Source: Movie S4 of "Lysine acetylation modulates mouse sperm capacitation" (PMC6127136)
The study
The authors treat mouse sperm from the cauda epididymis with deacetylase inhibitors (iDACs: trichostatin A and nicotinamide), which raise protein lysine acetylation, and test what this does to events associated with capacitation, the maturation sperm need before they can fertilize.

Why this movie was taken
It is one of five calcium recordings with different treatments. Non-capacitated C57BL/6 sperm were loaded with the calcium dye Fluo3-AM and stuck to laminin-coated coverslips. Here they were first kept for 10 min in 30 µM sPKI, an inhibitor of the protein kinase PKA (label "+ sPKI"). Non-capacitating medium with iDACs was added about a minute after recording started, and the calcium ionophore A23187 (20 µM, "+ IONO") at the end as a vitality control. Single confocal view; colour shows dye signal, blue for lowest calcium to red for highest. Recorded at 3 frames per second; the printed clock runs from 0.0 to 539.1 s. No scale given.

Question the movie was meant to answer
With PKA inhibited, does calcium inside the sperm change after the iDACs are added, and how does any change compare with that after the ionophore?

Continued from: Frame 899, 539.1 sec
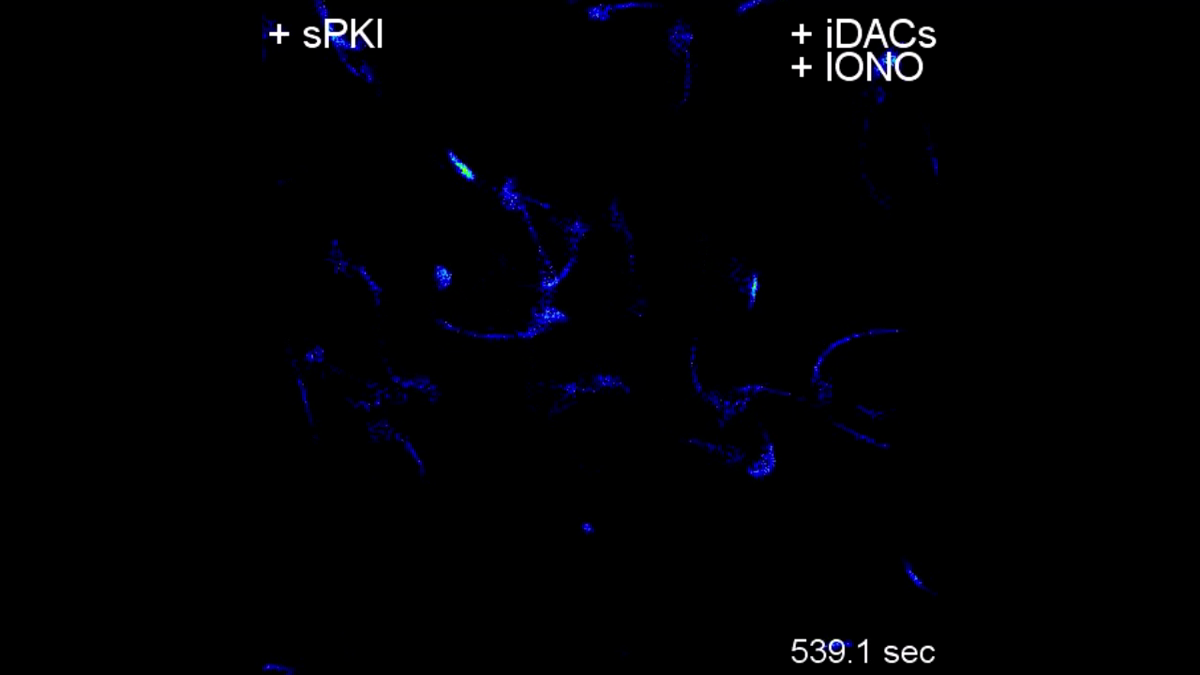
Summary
These non-capacitated mouse sperm probably keep calcium low by pumping it out while tail CatSper channels stay mostly closed. With sPKI present, Fluo3 is near background in most cells through the first minute. After the iDACs go in, at 54 s, the attached cells show no shared calcium rise for nearly six minutes. Several bodies appear or brighten, but drifting, tilting and edge-on rolling explain most of these changes, probably including the very bright head that drifts in at about 136 s and stays bright until about 450 s. One head in the central group is different: it brightens smoothly from about 240 s.

A23187, added at 404 s, carries calcium across membranes without needing CatSper or PKA. Few cells respond before about 445 s. Fluo3 then climbs across the field, fastest until about 495 s, and is still edging up at 539.1 s. By then the area with detectable signal is about six times that just before ionophore, as heads brighten in place and midpieces become traceable, although most cells stay near the bottom of the scale. At least one flagellum keeps moving to the end.

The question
With PKA inhibited, iDACs produce no detectable shared calcium rise, whereas the ionophore produces a delayed, progressive, field-wide one. Leaving out the mobile and newly arrived cells and the one slow riser, the detectable area barely differs between the first minute and the last minute of iDACs. The paper's other recordings give the comparison: with iDACs alone (Movie S2), most cells brighten together from about 180 s and the detectable area roughly doubles, while vehicle (Movie S1) gives no lasting rise. This fits acetylation acting through PKA; a later preprint reports that acetylating PKA's catalytic subunit raises its activity (PMC13684769). Two limits remain. Each recording is one field, and this one is sparse and dim, so a small iDAC effect could be missed. Loose cells and focus changes also make single-cell brightness unreliable.

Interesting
1. One head in the central group brightens steadily during iDACs, from traces before 240 s to a full head by about 340 s, and continues to ionophore. It does not narrow over that time, so rolling is unlikely. It may be slowly gaining calcium despite sPKI, or settling into focus. Confidence in a calcium rise is low to moderate. Z-stacks and a ratiometric dye would test this.

2. At least one sperm probably keeps beating more than two minutes into A23187: a midpiece joined to the central group's lower head repeatedly reverses from about 478 s to the end while nearby heads stay put. In other work A23187 stops mouse sperm (PMC5024339), so this cell may have taken up little ionophore. Confidence is moderate, because cells overlap. Fast brightfield imaging alongside calcium would test this.

3. The ionophore response starts about 40 seconds late and builds gradually. The delay is about 20 seconds with vehicle and more than a minute with iDACs alone, so mixing probably sets much of it, with pumps such as PMCA4 opposing the influx. The course is clear; its cause is uncertain. A PMCA inhibitor, faster perfusion and a saturating calcium calibration would separate these.

